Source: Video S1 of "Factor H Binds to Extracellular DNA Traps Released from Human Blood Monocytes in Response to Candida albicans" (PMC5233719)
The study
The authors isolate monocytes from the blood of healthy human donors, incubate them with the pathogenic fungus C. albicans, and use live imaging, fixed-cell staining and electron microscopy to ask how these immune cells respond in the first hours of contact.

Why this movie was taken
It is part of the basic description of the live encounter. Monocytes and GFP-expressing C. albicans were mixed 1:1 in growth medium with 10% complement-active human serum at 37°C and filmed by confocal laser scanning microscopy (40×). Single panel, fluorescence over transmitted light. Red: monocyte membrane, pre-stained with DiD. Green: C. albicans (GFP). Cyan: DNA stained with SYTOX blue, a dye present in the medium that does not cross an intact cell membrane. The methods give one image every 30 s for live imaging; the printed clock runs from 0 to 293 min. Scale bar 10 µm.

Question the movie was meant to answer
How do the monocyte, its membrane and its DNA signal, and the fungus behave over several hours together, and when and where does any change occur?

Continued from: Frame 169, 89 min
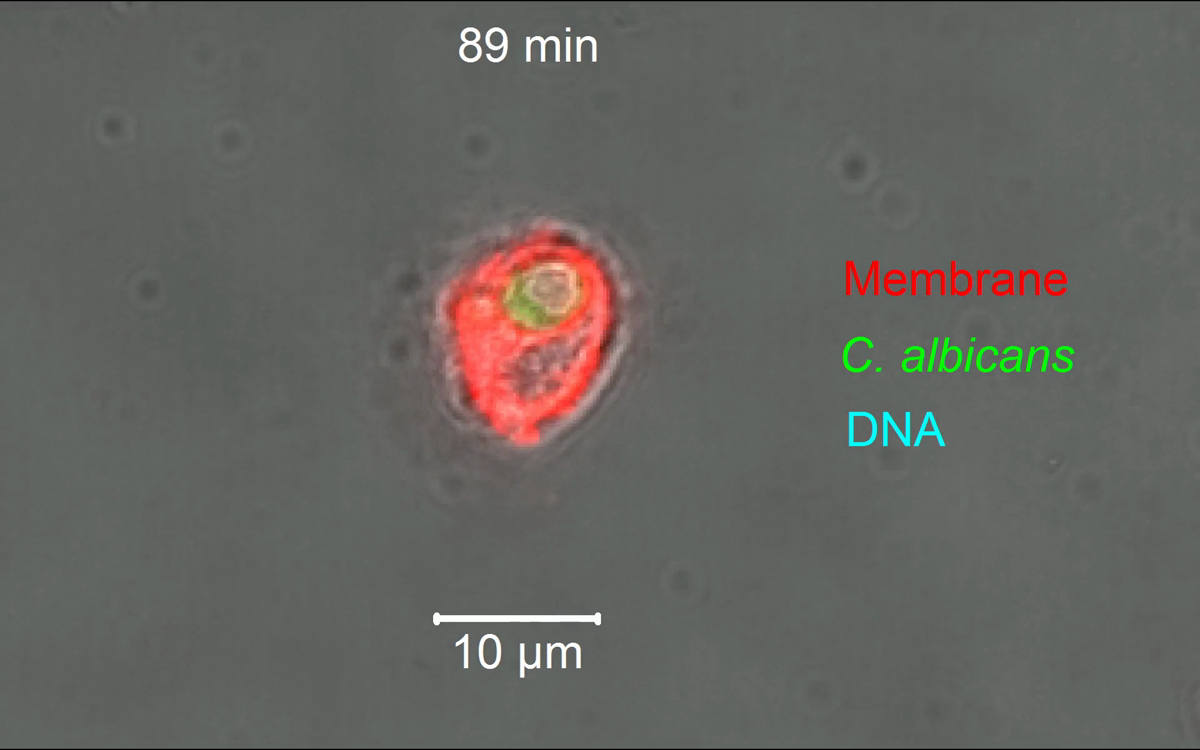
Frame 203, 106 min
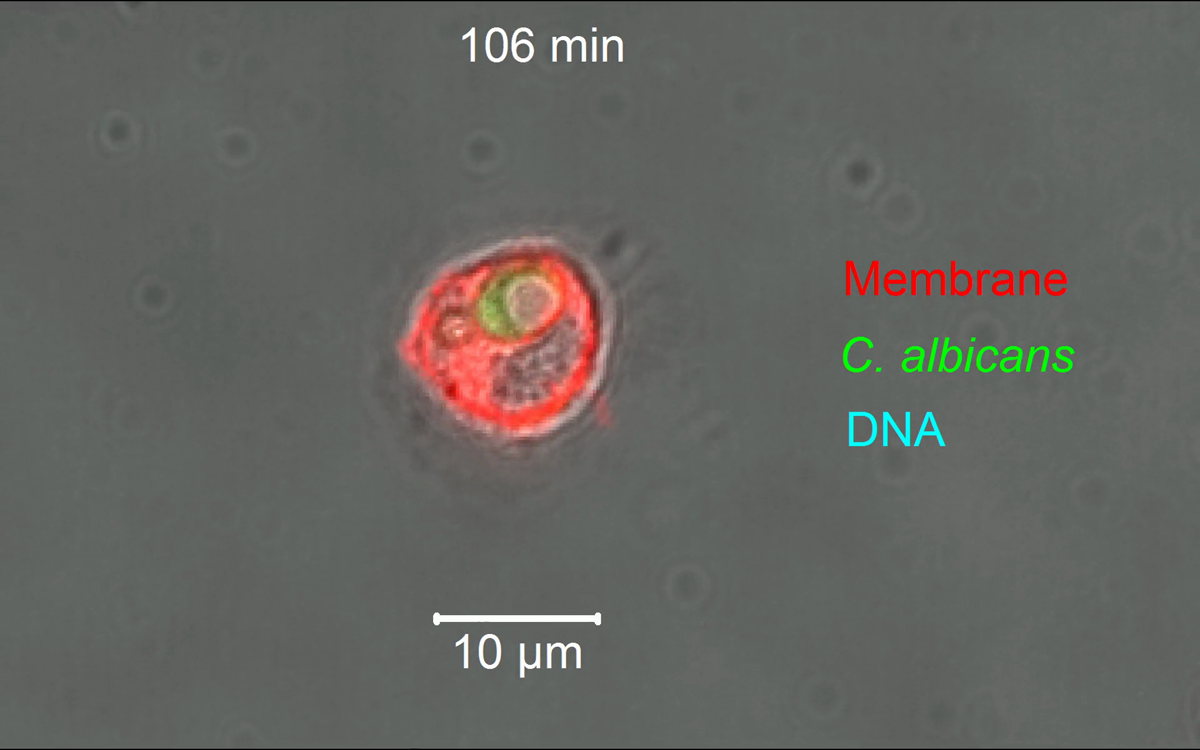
The monocyte stays rounded, but its cortex is still active and its membrane still excludes SYTOX. A small DiD-positive bulge grows beside the nucleus at 94–97 min, has shrunk by 101 min and is gone by 103 min, as a bleb or short ruffle would be. By 106 min a blunt point forms on the flank away from the nucleus. Faint radial lines outside the margin near the yeast, clearer from 97 min, could be retraction fibres left by the withdrawn skirt. No broad spreading resumes.

The yeast stays enclosed by DiD throughout, which favours a stable phagosome. Its GFP keeps the same crescent around a pale round body, so that body is more likely a large fungal vacuole than a passing overlay; viability remains uncertain, and no hypha is visible. Next to the phagosome, a pale spot sharpens into a small ringed body by 106 min: perhaps an endosome or vacuole, but a small yeast or bud would look similar.

The presumed nucleus looks larger and more granular. Early swelling or chromatin change is possible, but cell rotation or a different optical section could explain it equally well.

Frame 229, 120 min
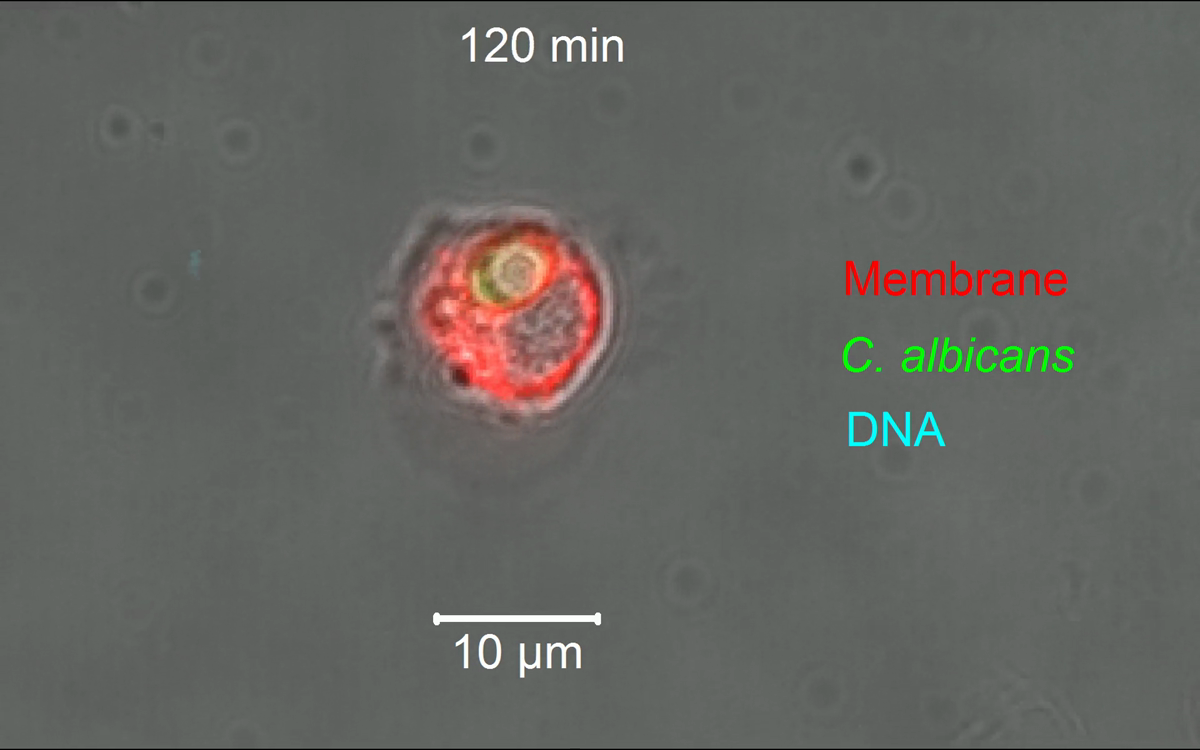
The monocyte loses the sharp, DiD-lined edge on the flank away from the nucleus and puts out a thin fringe there. The blunt point withdraws by 109 min, so it was transient. From about 113 min, faint shadows appear outside this flank, and by 118–120 min they form an irregular, DiD-poor border. This could be renewed ruffling or low blebs over a weakened cortex; focus may exaggerate it, but its restriction to one side favours a real local change. The rest of the cell stays rounded.

The presumed nucleus gradually loses its elongated outline, from about twice as long as wide to about one and a half times, while its visible area hardly changes. This is rounding more than swelling. A similar rounding and loss of lobes is known in neutrophils before DNA release, but no lobes are seen here and rotation still cannot be excluded. It remains SYTOX-negative; the SYTOX-positive specks passing at a distance are probably foreign DNA or debris.

The yeast stays DiD-wrapped and without a hypha. Its GFP crescent narrows by 120 min, probably because it tilts, so fungal damage cannot be inferred.

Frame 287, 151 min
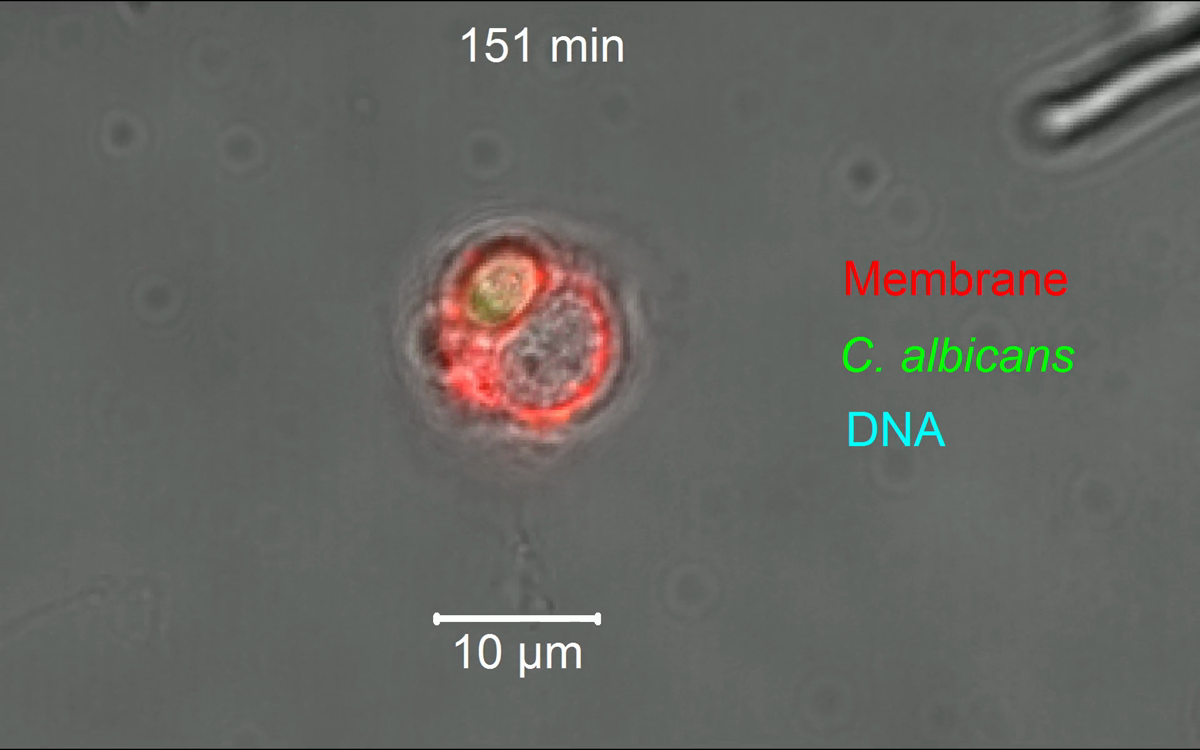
The monocyte's nucleus continues to swell and round up while its plasma membrane still excludes SYTOX. The DiD-poor oval widens from about 5.5 to 6–7 µm and gains a clear rounded edge by 151 min, leaving only a thin DiD-rich rim on its outer side. This sustained trend favours real nuclear rounding, perhaps with chromatin loosening, although a different optical section may exaggerate it. A dark spot inside could be a nucleolus or condensed chromatin.

The fringe seen at 120 min has largely gone by 130 min, so it was transient ruffling or blebbing, not lasting cortical failure. The cell stays rounded. A paler band outside the DiD edge later on may be focus.

The wrapped yeast stays oval. Its GFP crescent widens, then fades, fitting tilt or focus rather than proven killing. Outside, a filament about 2 µm wide enters from 130 min, probably a *C. albicans* hypha, though without visible GFP. Its tip moves about 0.8 µm/min while the shaft swings, then stops advancing after about 142 min and blurs, so much of this motion was drift of a loose hypha rather than growth. It does not touch the monocyte.

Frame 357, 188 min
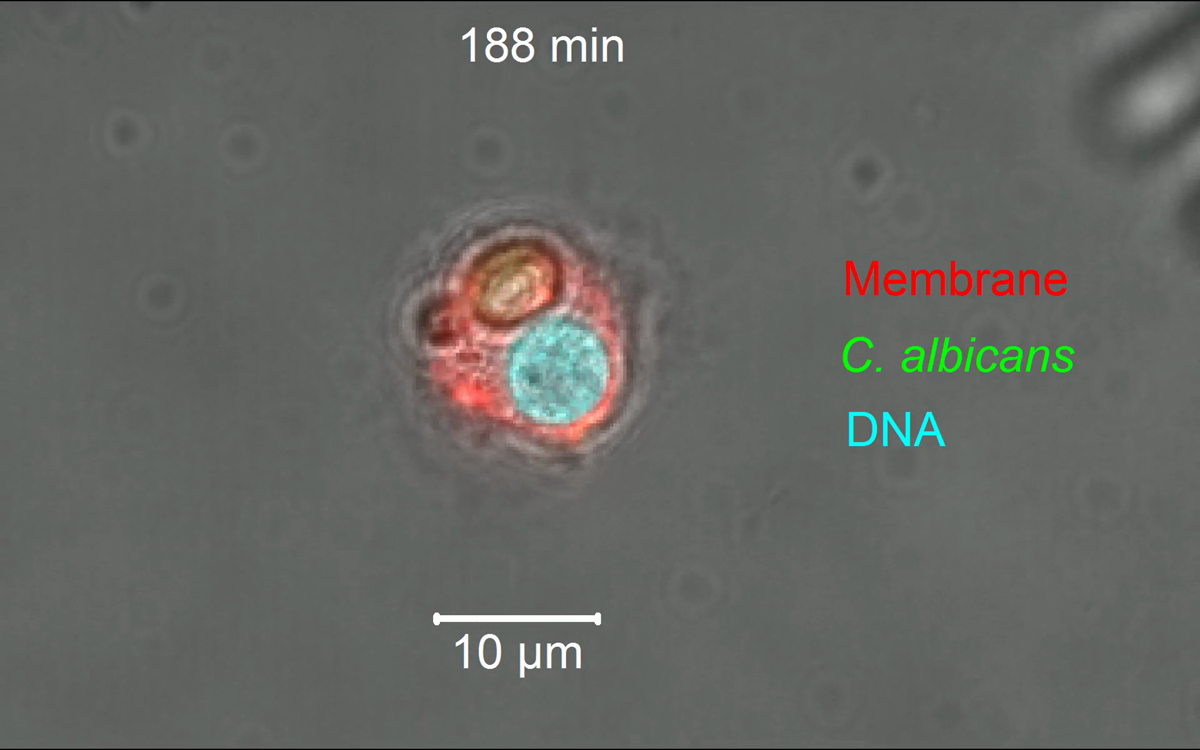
The monocyte's plasma membrane has now failed as a barrier: SYTOX begins to rise in the nucleus at about 170 min, is plain by 175 min and brighter at 188 min. The signal confirms that the DiD-poor body is the nucleus. The gradual brightening fits progressive dye entry and binding, perhaps with chromatin becoming more accessible.

The nucleus changes from oval to an almost perfect circle, about 6.5 µm across, mostly before or as dye enters. Nuclear remodelling therefore preceded detectable permeability, though the latest change is rounding rather than enlargement. DNA keeps a sharp boundary and none is visible outside, so this is lytic death without DNA release so far. It could be an early stage of trap formation, but pyroptosis or another necrosis remains possible.

DiD still outlines much of the cell, but becomes diffuse on the flank between nucleus and yeast, consistent with membrane disorganisation. The yeast's GFP shifts to its opposite end by 169 min, probably through rotation, then dims; killing is unproven. No hypha visibly pierces the monocyte, from inside or outside.

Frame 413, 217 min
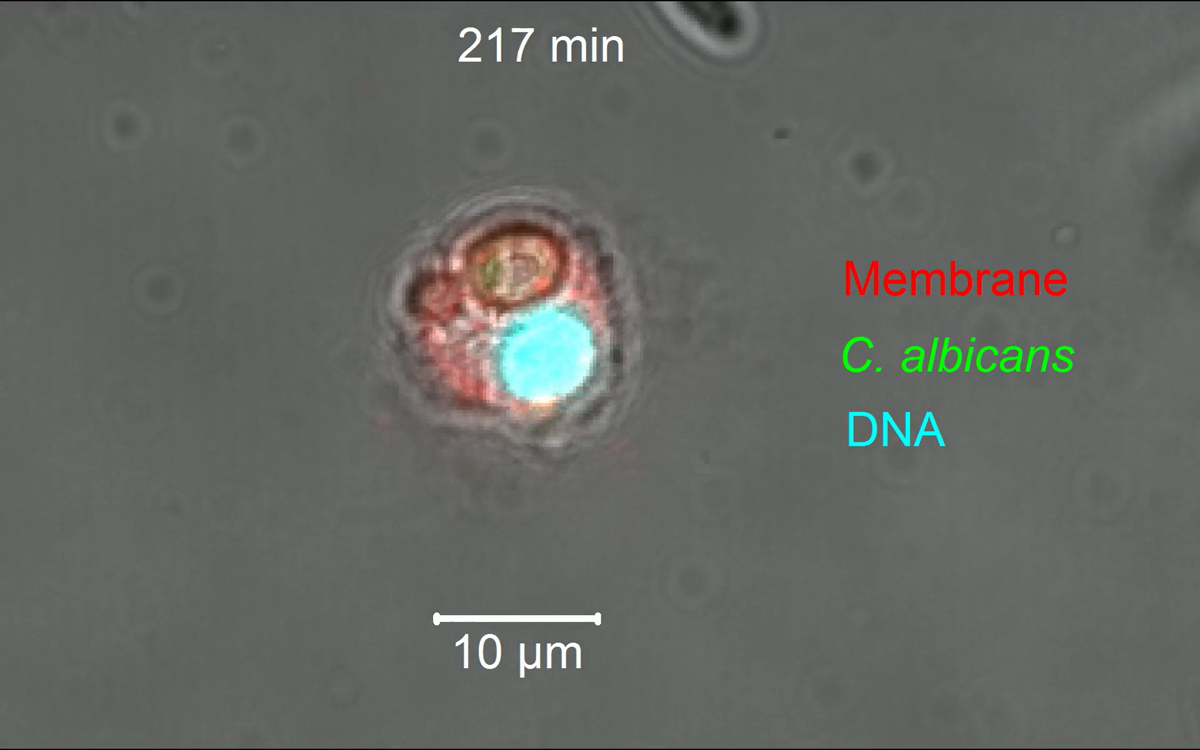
The dead monocyte's nucleus keeps taking up SYTOX while its DNA stays confined. Labelling rises steadily until about 207 min, then fills the nucleus almost evenly and looks close to display saturation, which hides chromatin texture. Continued dye binding explains this, with chromatin loosening a possible contributor. The nucleus stays compact and sharp-edged and shrinks slightly, from about 6.4 to 6 µm, so its earlier swelling has stopped. More than 40 min after permeability began, the DNA has not spread into the cytoplasm or medium.

The surface keeps deteriorating: the DiD-rich rim beside the nucleus thins, and low, DiD-poor bulges appear outside it by 212–217 min, probably blebs of a detaching membrane. Small DiD-positive specks near the margin from 202 min may be shed membrane, or drifting debris.

The yeast remains in place without a hypha. GFP shrinks to one side around a clearer internal body, probably a vacuole; tilt or fungal damage could explain this. The neighbouring ringed body looks paler and slightly larger and carries a trace of GFP, so it may be a small yeast or bud rather than a vesicle.

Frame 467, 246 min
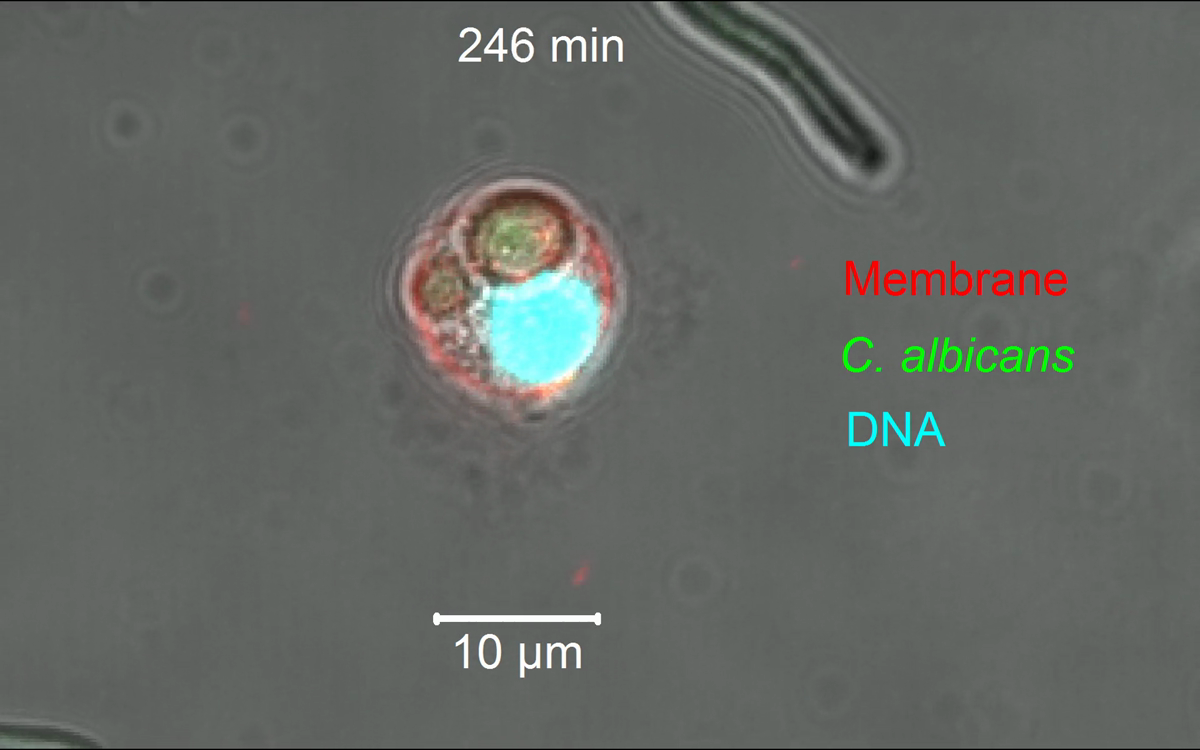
The dead monocyte's nucleus is expanding again and losing its circular shape. SYTOX-labelled DNA widens from about 6 to 7 µm, gradually from 218 min and faster after about 240 min, flattening against the phagosome and filling the space toward the cell edge. Chromatin loosening, with a weakened nuclear envelope, probably contributes, though saturation and focus can exaggerate the size. A faint SYTOX haze beside the outer flank from 236 min could be early leakage or blur; no clear release has occurred.

The irregular bulges disappear as the cell rounds up, and DiD concentrates at the margin while the interior clears, consistent with passive swelling and loss of cytoplasmic contents.

The enclosed yeast's GFP broadens across its centre, so its earlier shrinkage was probably tilt. The adjacent ringed body, about 3 µm across, becomes distinctly GFP-positive while the larger yeast's signal changes little, which makes a small yeast or bud the likeliest identity. It may be growing, filling with GFP or moving into the plane.

Outside, a hypha with weak GFP advances about 0.4 µm/min while its shaft stays put, indicating true tip growth. The wrapped yeast still forms none.

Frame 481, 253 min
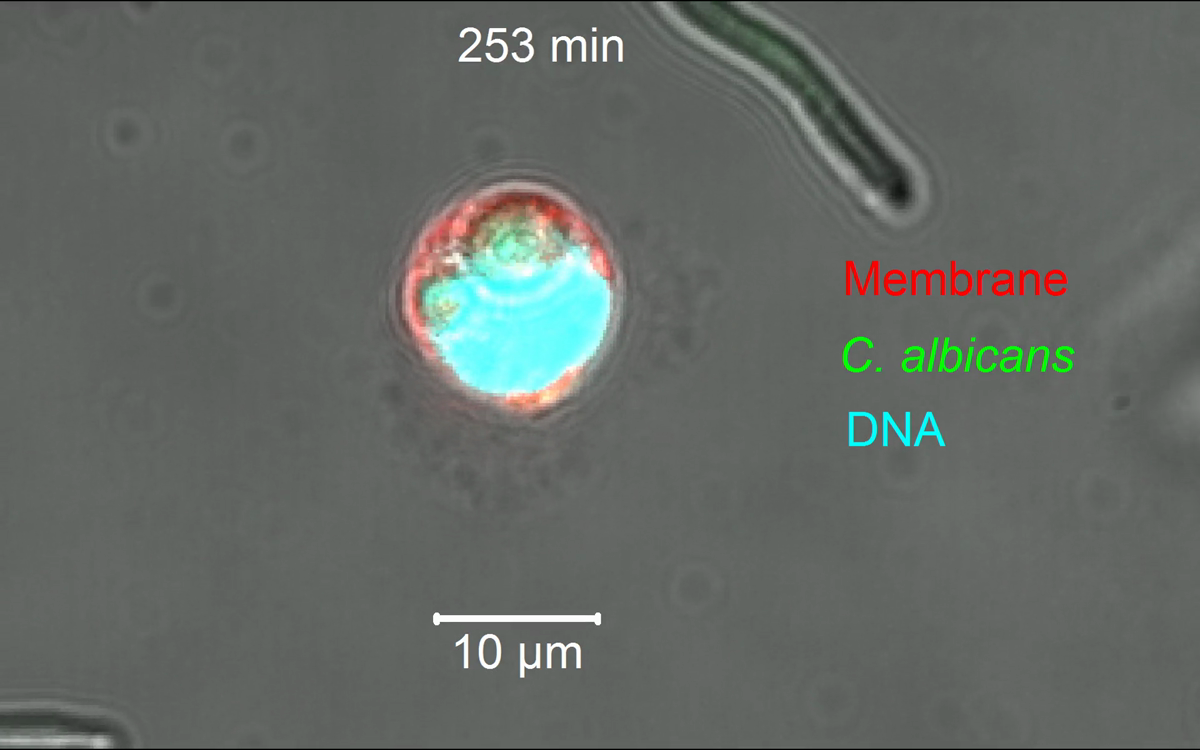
The dead monocyte's DNA has broken out of its nuclear compartment and is flooding the cytoplasm. In 7 min the SYTOX-positive area widens from about 7 to 11 µm and nearly doubles in extent. From about 247 min it advances with a ragged front into the granular cytoplasm on the side of the smaller fungal body, has crossed most of it by 251 min, then spreads over part of both fungal bodies by 253 min. Display saturation may exaggerate the size, but this directional front is best explained by nuclear envelope failure and swelling, decondensed chromatin.

The DNA still stops at the DiD-lined margin, and the cell becomes rounder without clearly enlarging. The plasma membrane therefore admits small SYTOX molecules but still holds back chromatin. In neutrophils, chromatin likewise swells until it meets the cell membrane, which briefly restrains it before bursting [PMC6138659], so this now looks closer to that pathway than to simple necrosis, although no release is visible.

SYTOX over the fungi probably reflects overlying monocyte DNA; fungal dye uptake cannot be excluded. Both keep GFP, supporting a second yeast or bud. Neither forms a hypha, while the outside hypha extends at about 0.4 µm/min, still untouched.

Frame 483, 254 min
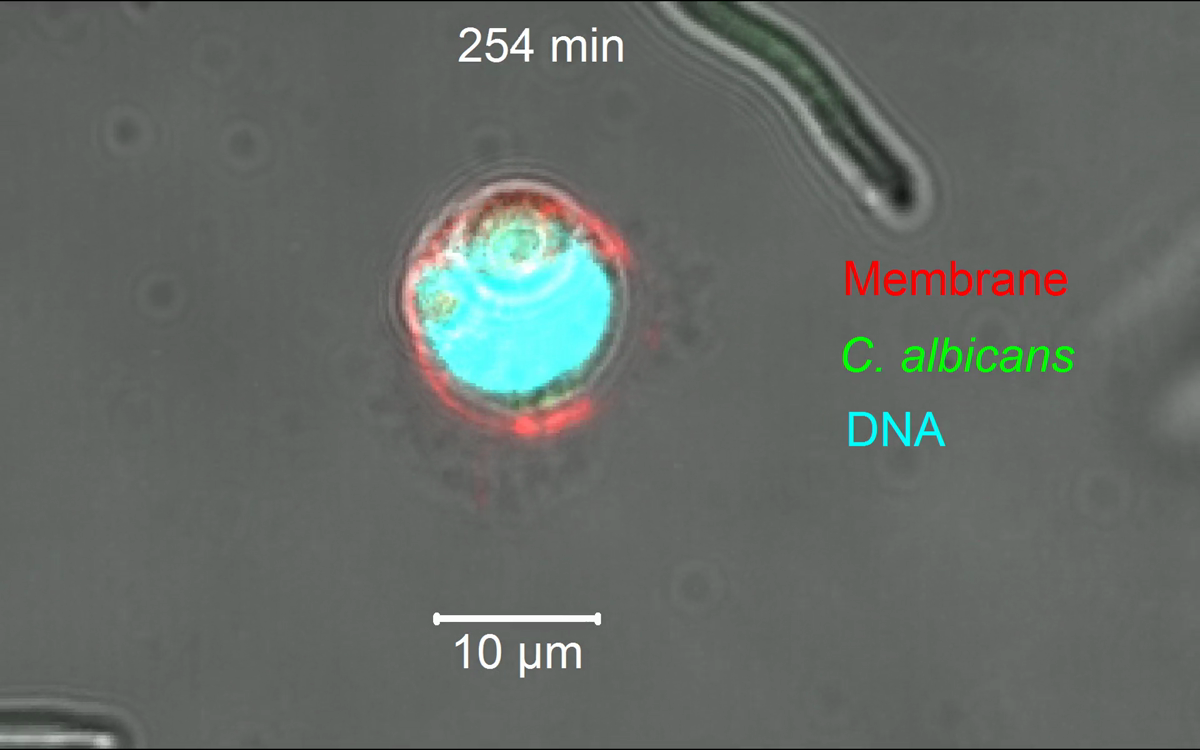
The dead monocyte's outer membrane is giving way on the flank beside the DNA. Between two successive images at 253–254 min, the DiD-positive layer at the edges of that flank swings about 1–2 µm outward and splays like two loose flaps, with a stretch of roughly 8 µm between them where no DiD is seen. DiD was already thin over part of this flank. The fungi stay put, so a focus shift cannot explain this. After minutes of chromatin expansion, the abruptness suggests a weakened membrane giving way under internal pressure, though a large detached bleb crossing the plane is possible. Faint DiD specks just outside may be membrane fragments.

SYTOX, GFP and the cell's transmitted-light edge on this flank are still almost exactly where they were, while only DiD has moved. The DiD signal was probably recorded moments after the others and caught the tear under way. The image therefore shows the membrane failing, but not that the DNA stayed confined once it had opened.

Both fungal bodies stay inside without hyphae, and the outside hypha does not touch the cell, so it did not cause the tear.

